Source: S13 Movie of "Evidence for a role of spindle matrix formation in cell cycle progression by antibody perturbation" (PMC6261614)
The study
The authors film living syncytial Drosophila embryos, in which many nuclei divide in a shared cytoplasm, to ask how cell cycle proteins relate to the spindle matrix, a membrane-less protein assembly that surrounds the microtubule spindle. They compare uninjected embryos with embryos injected with colchicine, which depolymerises microtubules, or with an antibody against the matrix protein Chromator.

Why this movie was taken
It is the colchicine condition for the kinase Polo. The embryo expresses Polo-GFP (green, the only marker; DNA, tubulin and the nuclear envelope are not labelled) and was injected with about 100-200 pl of 1 mg/ml colchicine. Single panel, confocal time-lapse with a 63x objective. The printed clock runs from 0 to 6 min 42 s, with distinct frames about 3 s apart. The time of injection relative to the first frame is not stated, and there is no scale bar.

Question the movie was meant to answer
Where is Polo-GFP, and does its distribution change over time, when microtubules are depolymerised?

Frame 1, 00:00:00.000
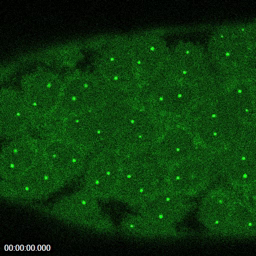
This is the cortex of a syncytial fly embryo, where many nuclei share one cytoplasm and divide nearly synchronously without cytokinesis. Polo is a mitotic kinase. From other work, it promotes centrosome maturation by driving assembly of pericentriolar material, including Cnn (PMC9156973), then acts at kinetochores and on the spindle, and later at the midzone. Normally, the two centrosomes of each nucleus separate along the envelope and organise the spindle poles. Colchicine binds tubulin dimers and blocks their polymerisation, so the experiment asks which Polo locations need microtubules and whether Polo can still gather where a spindle would have formed.

At this moment Polo-GFP is concentrated at scattered compact foci, almost certainly centrosomes, many lying in pairs. Most of the rest is a diffuse cytoplasmic pool, with faint lines and arcs between some focus pairs that may mark the borders of cortical buds. No kinetochore clusters or spindle-shaped signal is visible. No nuclear enrichment is visible either, but the section may pass above the nuclei, so this says little about the stage; interphase or very early prophase is likely. The dark gaps near the embryo's edges are probably clefts between buds. Polo is therefore at centrosomes at the start, but with the injection time unknown, this frame cannot show how completely the microtubules are already gone.

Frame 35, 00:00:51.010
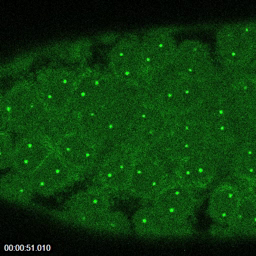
Polo stays at the centrosomes and the nuclei do not visibly advance in mitosis. The paired foci keep almost the same spacing, so centrosomes are neither separating further nor collapsing together, and no kinetochore or spindle-shaped signal has appeared. That fits microtubules already being lost, but also simply a short stretch of one cell-cycle stage. Foci that dim and brighten are probably moving through the focal plane.

The cortex itself shifts, with foci and surrounding cytoplasm moving together, farther at one end of the field than the other. This suggests bulk cytoplasmic or whole-embryo movement, possibly a response to injection, rather than centrosome-driven motility.

Faint Polo-GFP lines and arcs border rounded domains that each enclose a focus pair. They meet between domains and do not radiate from the foci, so they are probably cortical bud or furrow boundaries rather than asters.

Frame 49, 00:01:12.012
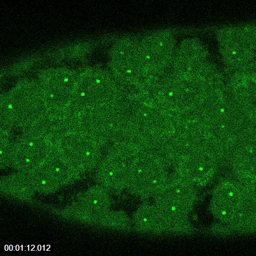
Polo remains on the centrosomes, and the nuclei still show no sign of mitotic entry. The focus pairs that can be followed keep their spacing to within a few percent, and no kinetochore clusters or spindle-shaped accumulation appear. The centrosomes are therefore still held in place relative to each other, whatever microtubules remain.

Many foci do fade, but mostly in one roughly 3 s step at the end, and one member of a pair often dims while its partner stays bright. The cytoplasmic clefts between buds widen and the faint boundary lines weaken in the same step. Such an abrupt, shared change is most likely the cortex moving relative to the optical section, probably toward a shallower level where buds are more separated, and not Polo leaving centrosomes. If Polo were really being released, those foci should stay dim when this level returns to focus. The widening clefts also strengthen the reading that several edge gaps lie between buds.

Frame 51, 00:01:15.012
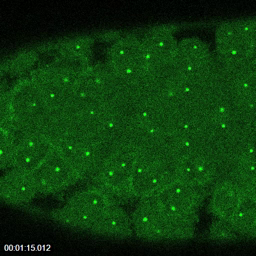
Polo was never lost from the centrosomes: many foci that had faded regain full brightness within one roughly 3 s step, at essentially the same positions. That meets the test set in the last note and argues against Polo release. Recruiting Polo anew to so many centrosomes this quickly is also unlikely, especially as other foci that were bright dim and blur or vanish at the same moment, including several toward the narrow end.

The embryo's outline broadens and new foci appear near its margins, as expected if the optical section now cuts deeper through the curved cortex. The centrosomes therefore sit at different depths, even within a pair, and focus brightness cannot be read as Polo amount here.

With more pairs now complete, their members still lie apart and unclustered. No kinetochore or spindle-shaped Polo signal has appeared, so mitotic entry remains undetected.

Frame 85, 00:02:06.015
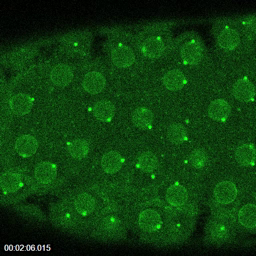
The nuclei now show up as round bodies holding more Polo-GFP than the surrounding cytoplasm, with a slightly brighter rim in many, so Polo has a nuclear pool that does not require a spindle. The smooth outlines suggest the envelope has not broken down.

Each nucleus appears first as a small, blurred patch beside a focus and then broadens into a sharp disc, in different nuclei at different times. This is what an optical section descending from the apical centrosomes into rounded nuclei would produce. Polo import probably adds to it: even in nuclei already cut as broad discs, the interior rises from about 1.3 to 1.5 times the surrounding cytoplasm between 1:48 and 2:06, while that cytoplasm dims slightly. In other work, activated Polo enters fly nuclei before envelope breakdown (PMC5700101). Small Polo puncta also begin to appear in the cytoplasm between the nuclei.

The foci lie at or over nuclear edges, supporting their identity as centrosomes, and pairs that can be followed keep nearly the same spacing. Bright spots over a few nuclei are probably overlying centrosomes; no clear kinetochore clusters appear.

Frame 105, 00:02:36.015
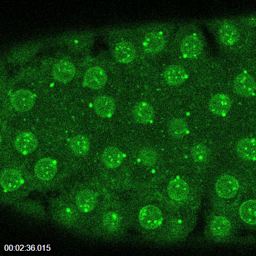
The nuclei have now entered mitosis, most likely prophase: Polo-GFP gathers into several small bright spots inside most of them. These are probably kinetochores assembling on condensing chromosomes, since a fly nucleus carries eight chromosomes and one optical section would catch only some of their centromeres. A few nuclei show spots by about 2:15 to 2:21 and most by 2:30, while two near the narrow end lag, as expected of a nearly synchronous cytoplasm-wide signal with small local delays.

Refocusing alone does not explain this, because nuclei that were sharp and smooth at 2:06 are equally sharp but spotted now. Away from the spots, nuclear Polo climbs from about 1.5 to 1.7 times the local cytoplasm, so import continues. Discs stay round and many keep a bright rim, so the envelope probably still holds its shape.

The cytoplasm fills with small Polo puncta, nearly twice as many as at 2:06. They could be membrane sheets carrying nuclear pores (annulate lamellae), which fly embryos contain (PMC4967450), but no marker shows this.

Centrosomes keep their Polo at the nuclear edges, and nothing spindle-shaped has formed. Polo's kinetochore loading therefore probably needs no spindle microtubules, although this movie cannot confirm complete depolymerisation.

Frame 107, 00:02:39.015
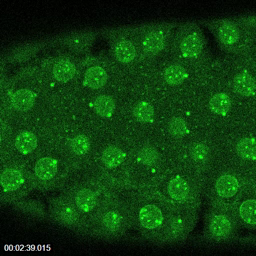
The nuclei stay in the same prophase-like state over these 3 seconds, with Polo-GFP still on the probable kinetochores, in the nuclear interior and at the centrosomes. In several nuclei, bright internal spots recur in nearly the same positions, for instance the cluster along one side of a nucleus next to the deep cleft. This makes them real chromosome-associated structures rather than detector noise, and supports the kinetochore reading without proving it.

Other spots change: one nucleus loses a short arc of Polo beside its centrosome, and its neighbours show slightly rearranged spots. Small chromosome movements or a slight shift in depth would explain this, so it is not evidence of Polo unloading.

The nuclei remain round, with rims still visible in several and Polo still higher inside than outside, so no envelope breakdown is detectable. Centrosomes hold their places at the nuclear edges, and no spindle-shaped Polo has appeared.

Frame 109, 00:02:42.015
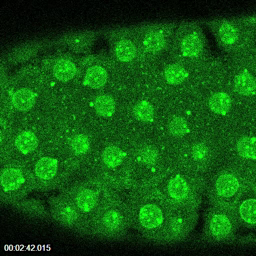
The nuclei remain in the same prophase-like state, and the apparent jump in Polo is almost certainly not biological. Polo-GFP brightens in the nuclei, cytoplasm and cortical buds together within one roughly 3 s step. Import would raise the nuclear pool at the cytoplasm's expense, and synthesis with GFP maturation is far too slow. A change in detection, such as higher gain or a thicker optical section, fits better, so Polo levels should not be compared across this step.

The probable kinetochore spots stand out less from the nuclear interior, but many are still recognisable near their former positions, for instance in the nuclei beside the cleft. Their lower contrast therefore need not mean that Polo has left the chromosomes.

Nuclei keep round outlines and stay richer in Polo than the cytoplasm, so the envelope still appears to confine a nuclear pool, although rims are harder to judge. Centrosomes hold their Polo and their places, and no spindle-shaped signal has appeared.

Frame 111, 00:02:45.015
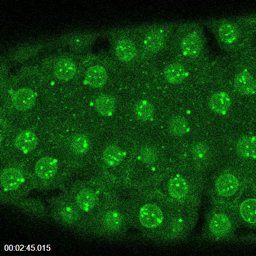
The nuclei remain in a prophase-like state, with Polo-GFP still on the probable kinetochores, and the drop in overall signal is not Polo being lost. Nuclei, cytoplasm and buds dim together within about 3 s. Leakage from the nuclei would brighten the cytoplasm, and degradation would hardly follow a sudden rise so closely. This rise and fall strengthens the reading of 2:42 as a brief change in detection.

With the haze gone, most well-focused nuclei show several discrete spots, many matching fainter ones seen 3 s ago, as in the nuclei flanking the deep cleft. Polo therefore stayed on these structures throughout. The spots are scattered or in short rows rather than gathered into one plate, as expected of chromosomes that have not congressed.

Smooth rims are clear again in several nuclei, and Polo remains higher inside than outside, so no envelope breakdown is detectable. Centrosomes keep their Polo and places at the nuclear edges, with no spindle-shaped signal.

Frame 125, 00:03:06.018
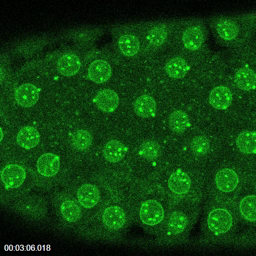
The nuclei are still in a prophase-like state and go on importing Polo-GFP: away from the spots their interior reaches almost twice the level of the surrounding cytoplasm, up from about 1.7 times just before this interval. Nuclei of matched width show the same rise, so depth alone does not explain it. The rim becomes a thin, continuous ring in many nuclei, mostly by about 2:54, and several small, blurred nuclei broaden to match their neighbours. Nuclei that were already broad, such as those beside the deep cleft, barely enlarge. The sharper rims and widths therefore come mainly from the optical section reaching nuclear equators, where the envelope is seen edge-on, rather than from swelling, although some added Polo at the envelope cannot be excluded.

The chromosomes show no gathering into a plate: their spots remain scattered through the interior. In one mid-field nucleus a short row of spots appears by 2:48 and is gone by 3:06, probably passing through the section or shifting slightly, not unloading Polo.

Some centrosomes dim as expected for more apical structures, while others stay bright at nuclear edges. Small Polo puncta remain plentiful in the cytoplasm. Neither envelope breakdown nor spindle-shaped accumulation is detectable.

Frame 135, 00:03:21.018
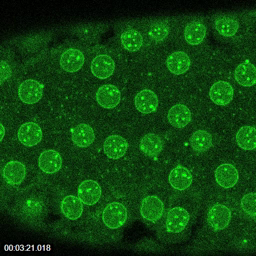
The nuclei remain in a prophase-like state, with Polo-GFP confined inside a smooth, probably intact envelope and on probable kinetochores that have not gathered into a plate. Rims and nuclear widths shrink back around 3:12 to 3:15 while centrosomes sharpen, then the pattern reverses by 3:21: almost every nucleus shows a thin Polo ring, and several centrosomes fade. One beside a mid-field nucleus is bright at 3:15 and gone 6 s later. This reversal supports an optical section moving up and then deeper, rather than nuclear swelling or Polo leaving centrosomes.

Near the embryo's margin, a nucleus that was sharply ringed with bright spots now has a weaker rim and almost no spots, probably because the section has passed its equator. This hints that the kinetochores lie toward the apical, centrosome-facing side. In other work, fly embryo nuclei hold their centromeres apically (the Rabl arrangement), so losing spots at depth need not mean Polo unloading. No spindle-shaped Polo appears.

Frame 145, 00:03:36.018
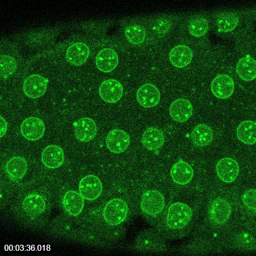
The nuclei are still held in a prophase-like state, with Polo-GFP confined inside smooth envelopes, along their rims, and on scattered probable kinetochores. Polo remains higher inside than in the cytoplasm, so the envelope has not detectably broken down, and no spindle-shaped signal surrounds any nucleus.

The kinetochore spots rearrange within seconds. One mid-field nucleus loses most of its spots by about 3:27 and shows several again by 3:33, while a neighbour ends with a short row. Reappearance argues against Polo unloading. Chromosome movement, nuclear rotation or small depth shifts could all contribute, and the row is too isolated to call congression.

Near one margin, a nucleus that showed only spots in a hazy patch broadens into a disc with a partial rim while its spots persist. Seeing the spots before the full disc supports the apical-kinetochore idea. Neighbouring nuclei and cytoplasm drift together, so bulk cortical or embryo movement probably explains this and the new marginal foci, rather than centrosome-driven transport.

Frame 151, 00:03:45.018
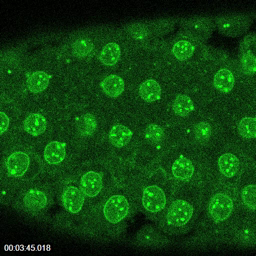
The nuclei are still in a prophase-like state, with Polo-GFP on scattered probable kinetochores and centrosomes, and what changes is mainly which level of each nucleus is sampled. Mostly within the last 3 s, mid-field nuclei narrow and their rims weaken while centrosomes sharpen at their edges, and a faint bud-boundary arc returns nearby. Several nuclei along one margin shrink to hazy caps with one or two bright spots. The section has therefore probably moved apically. Envelope breakdown is unlikely, because nuclei near the opposite margin keep or gain sharp rims and Polo stays richer inside.

More kinetochore spots appear as the section rises: one nucleus goes from about three to at least six. Beside the cleft, a nucleus nearly empty of spots at 3:36 now shows several. This strengthens the apical-kinetochore idea and argues that their earlier absence was not Polo unloading, although some new loading cannot be excluded. The spots form no plate, and no spindle-shaped Polo appears.

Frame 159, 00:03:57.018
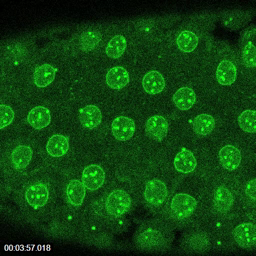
The nuclei are still in a prophase-like state: Polo-GFP stays concentrated inside envelopes that are probably intact, with scattered kinetochore-like spots, and no spindle-shaped signal. Mid-field nuclei broaden and regain sharp rims, mostly within 6 s, as centrosomes fade from many of their edges. Meanwhile one margin gains new foci, probably centrosomes, and a newly visible spotted nucleus, whereas nearby nuclei that were sharply ringed lose rim and spots. Together this suggests that the section now cuts deeper through the curved cortex, rather than swelling, Polo unloading or local envelope breakdown. Nuclei and cytoplasm also drift together, as in earlier bulk movement.

The chromosomes have not congressed. In one mid-field nucleus, three or so spots line up across the middle at 3:51, then appear scattered again by 3:57. Such a brief row fits depth shifts, nuclear rotation or small chromosome movements better than a stable metaphase plate. Polo therefore remains on kinetochore-like structures without detectable spindle assembly.

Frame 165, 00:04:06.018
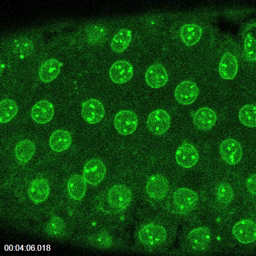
The nuclei remain in a prophase-like state, with Polo-GFP confined inside rimmed envelopes and on scattered probable kinetochores. Along one margin, nuclei that were hazy or unseen beside bright centrosomes become spotted discs, one with a sharp rim, as nearby centrosomes fade. Several mid-field centrosomes dim too, and one half-hazy nucleus gains a complete rim. This sequence fits the section cutting deeper, from apical centrosomes into nuclei, rather than new Polo import or centrosomes losing Polo. The nuclei also drift together by roughly a quarter of their width, so bulk movement continues.

The small cytoplasmic Polo puncta, thinning since about 3:36, are almost gone, although nuclei are cut as widely and sharply as when puncta were plentiful. Polo probably leaves them, or they disassemble, as mitosis advances and while nuclear rims still hold.

Most outlines are smooth and round, but one nucleus near a margin becomes egg-shaped. One mid-field nucleus drops from about six spots to two or three while keeping its rim, again consistent with apical kinetochores. In one of two touching nuclei, spots merge into a short bar by 4:03 that is more compact by 4:06. Chromosome movement or changing depth could produce this, but one transient bar is not evidence of congression. Neither envelope breakdown nor spindle-shaped Polo is detectable.

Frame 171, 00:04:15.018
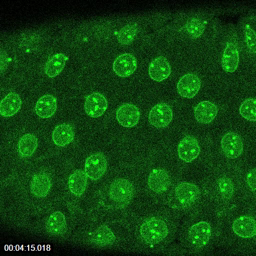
The nuclei begin to lose their round shape while still holding Polo-GFP inside mostly rimmed envelopes and on scattered probable kinetochores. Several are now oval, one is drawn to a point, and a few carry a centrosome at the narrow end; the typical nucleus has gone from nearly circular at 3:36 to about a tenth longer than wide. Residual microtubules pulling on centrosomes, or a softening envelope, could do this. Polo is still about twice as concentrated inside as outside, so no leak is detectable.

The nuclei drift together by roughly a quarter of their width toward one margin. There, sharply ringed nuclei narrow to hazy, spotted caps as centrosomes appear beside them. At the opposite margin, hazy caps become fuller, spotted discs. Opposite changes at the two margins suggest the embryo is rolling slightly, so earlier changes I put down to a section moving deeper may partly be roll.

The kinetochore spots fit this geometry. Spots persist in the caps after the rim fades, while one nucleus on the side now sampled deeper loses nearly all of its spots, again suggesting apical kinetochores rather than Polo unloading.

The short bar in one of the touching nuclei has resolved into separate spots, so it was not lasting congression. No spindle-shaped Polo is detectable.

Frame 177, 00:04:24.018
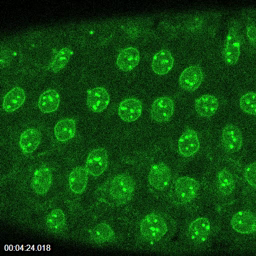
The nuclei stay in a prophase-like state, and this interval gives the clearest support yet for kinetochores lying apically. By 4:18 mid-field nuclei lose most of their Polo spots but keep strong rims, the row beyond the touching pair blurs, and nuclei at both embryo margins become fuller and more spotted. Within the next 3 s most of this reverses. Both margins changing the same way fits the section dipping deeper and returning, superimposed on the continuing sideways drift and roll.

By 4:24 the section is probably shallower than at 4:15: one mid-field nucleus goes from two or three spots to about six as its rim weakens, another shows about four, and nuclei along one margin nearly vanish. Recovery this fast argues against Polo unloading and reloading. The weakened rim is probably not envelope breakdown, since Polo is still almost twice as concentrated inside as outside and neighbouring rims remain sharp.

More nuclei become oval, about three in five of those in good view against two in five at 4:12, so the distortion spreads before any clear leak. The spots form no stable plate, and no spindle-shaped Polo appears.

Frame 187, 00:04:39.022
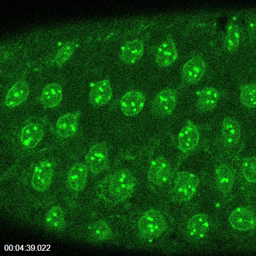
The nuclear envelopes are probably beginning to break down, as the distortion spreads to nearly all nuclei and Polo starts to leak. From about 4:27 to 4:33 one nucleus after another develops a corner or tapered tip, and by 4:39 many rims are thinner, broken or gone. Away from the spots, nuclear Polo falls from about 1.9 to 1.8 times the cytoplasm while the cytoplasm brightens slightly, as expected if the nuclear barrier is opening. In other work, the fly embryo envelope becomes fenestrated in mitosis but stays around the spindle except at the centrosomes (PMC4967450); here some corners carry a Polo-rich centrosome, but several tips show none. Residual microtubules or a loosening envelope could shape them.

A shallower section may contribute, since centrosomes and bud-boundary lines sharpen. But nuclei do not become smaller in section, and depth would not readily make round nuclei angular.

Polo stays bright on the probable kinetochores, so it is not released with the leaking nuclear pool. They remain scattered, with no plate or spindle-shaped Polo.

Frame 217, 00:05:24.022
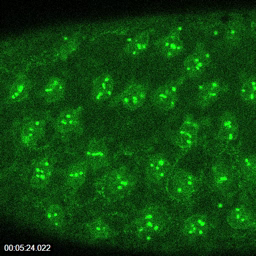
The nuclear envelopes have now probably become permeable in most nuclei. Rims fade over tens of seconds rather than in one step: the roundest mid-field nucleus keeps a sharp rim at 4:54 and has largely lost it by about 5:09, and a few margin nuclei still show partial arcs. Interior Polo keeps falling, but only part of the way: between the spots it is still about 1.6 times the cytoplasm at 5:24, against 1.8 at 4:39.

Much of the nuclear Polo is therefore retained as a nucleus-sized haze without a spindle shape. It may be held by a matrix-like assembly, as the study proposes, or by membranes, since in other work a fenestrated envelope stays around the fly spindle through mitosis (PMC4967450); this movie cannot decide. Centrosome-like foci now appear at several tips and corners that seemed empty, strengthening the link between centrosomes and nuclear distortion.

Polo stays on the probable kinetochores, which stand out more and often cluster. One of the touching nuclei holds a bar from about 5:00 to 5:24, longer-lived than earlier rows. Most neighbours remain scattered, so chromosome clustering or residual microtubules are possible, not general congression.

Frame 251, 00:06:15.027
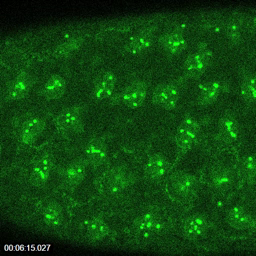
The chromosomes now look stalled in a prometaphase-like state: envelopes are largely open and Polo-GFP stays bright on the probable kinetochores, but 51 s bring neither general congression nor anaphase separation. Most clusters keep their nuclear positions while their spots shift slightly. In human cells, PLK1 kept on the kinetochore BUB complex can sustain checkpoint signalling (PMC7608062); something similar may apply here, though this interval is too short to prove arrest.

The bar in one of the touching nuclei lasts throughout, bending and ending with an extra spot above it. Its neighbour's row compacts by about 5:48, then mostly blurs at 6:15. Their differing behaviour fits local chromosome clustering or depth shifts better than spindle-driven alignment.

The nucleus-sized Polo haze stops declining: from about 5:33 it holds near 1.5 times the cytoplasm. The loss was therefore not a simple leak running to equality, and a fraction of Polo is stably retained after the rims have mostly gone, without becoming a spindle. Several tapered extensions fade, while nearby centrosomes that stay in focus keep their Polo. Residual microtubule loss could relax these tips, but depth changes also contribute: one tip focus is bright at 6:06 and absent 9 s later.

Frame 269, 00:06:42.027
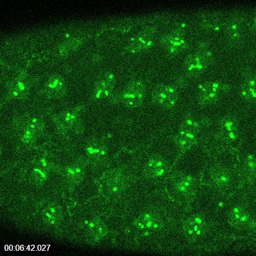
The chromosomes remain in a prometaphase-like state, but the probable kinetochores draw closer together in some nuclei. In one, a separate Polo spot joins a neighbouring bar by about 6:24, and the curved bar then persists to 6:42. Nearby, an end spot merges into another bar, and four spots in a third nucleus tighten into a compact group over tens of seconds. Because adjacent nuclei keep their places and Polo remains bright, this probably reflects local chromosome clustering rather than drift or kinetochore unloading, although overlap in depth may contribute. Other nuclei keep scattered spots, so there is still no general congression, and no sister sets separate.

Centrosomes that stay in focus retain Polo, and a faint nuclear-sized haze persists without forming a spindle. By the end, Polo's centrosomal and kinetochore locations have outlasted probable envelope breakdown without a detectable spindle. The haze is compatible with retention by a spindle matrix, but without a matrix or membrane marker that remains unproven, as does a lasting checkpoint arrest.

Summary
Polo is a kinase that acts from centrosomes and kinetochores, and normally also on the spindle. Here, in nuclei sharing one cytoplasm, it is on centrosomes from the first frame. Nuclei then import it: away from spots, nuclear Polo rises from about 1.3 times the cytoplasm at 1:48 to almost twice at 3:09, and holds there until about 4:21. Between about 2:15 and 2:36, spots that are probably kinetochores appear in most nuclei, suggesting prophase. Small cytoplasmic Polo puncta multiply from about 2:06 and vanish by about 4:06. Nuclei stay round and rimmed past 3:36, then become oval by 4:15 and angular by 4:39. From about 4:27 to 5:24 rims fade and part of the nuclear Polo leaks out, probably because envelopes become permeable. From 5:33 the haze left behind holds near 1.5 times the cytoplasm. Polo stays bright on the kinetochores, which cluster in some nuclei, with no spindle, general congression or sister separation by 6:42. The nuclei seem stalled in prometaphase, but the film is too short to prove arrest.

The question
Answered partly. Polo's distribution changes much as in the study's uninjected Polo-GFP embryo (S12): nuclear import to about twice the cytoplasm, kinetochore spots and transient puncta all occur there too, so these steps probably do not need a spindle. What differs is shape and ending. In S12 nuclei are drawn out between two polar centrosomes and become spindle-shaped, kinetochore spots fade within about 3 min of appearing, and spindles have elongated by about 4 min. Here nuclei are round at first, no spindle shape forms, and the spots stay bright more than 4 min after appearing. The retained haze is compatible with a spindle matrix holding some Polo, but membranes could also hold it: in the study's colchicine film of an ER marker (S18), a large dextran enters the nuclei while ER still surrounds them. Complete microtubule loss, the identity of the spots and envelope state are unlabelled here, and injection time is unknown. Changing focus and a brief detection jump at 2:42 limit comparison of absolute Polo amounts; nuclear-to-cytoplasm ratios are more robust.

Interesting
1. Nuclei are oval at 4:15, before a clear leak, and angular by 4:39, some with centrosomes at their tips. Residual microtubules may pull on them, or the envelope may be loosening. The shape change is certain, the cause is not. Test: film tubulin and lamin in three dimensions, with a higher colchicine dose.

2. Kinetochore-like spots merge into bars in some nuclei, lasting to 6:42, without a detectable spindle. Chromosomes may cluster through mutual adhesion, shrinkage of the nuclear space or residual microtubules. I am fairly sure of clustering, since labelled chromosomes also gather into compact clumps in the study's colchicine histone film (S6), though depth overlap contributes here. Test: track labelled centromeres, histone and tubulin in full z-stacks, with and without Chromator antibody.

3. Cytoplasmic Polo puncta appear as nuclei import Polo and vanish before nuclear rims fade, with or without colchicine. They may be pore-bearing membranes (annulate lamellae), which in fly embryos lose their pores in mitosis (PMC4967450). I am sure of the puncta, unsure of their identity. Test: co-image Polo-GFP with a nucleoporin.

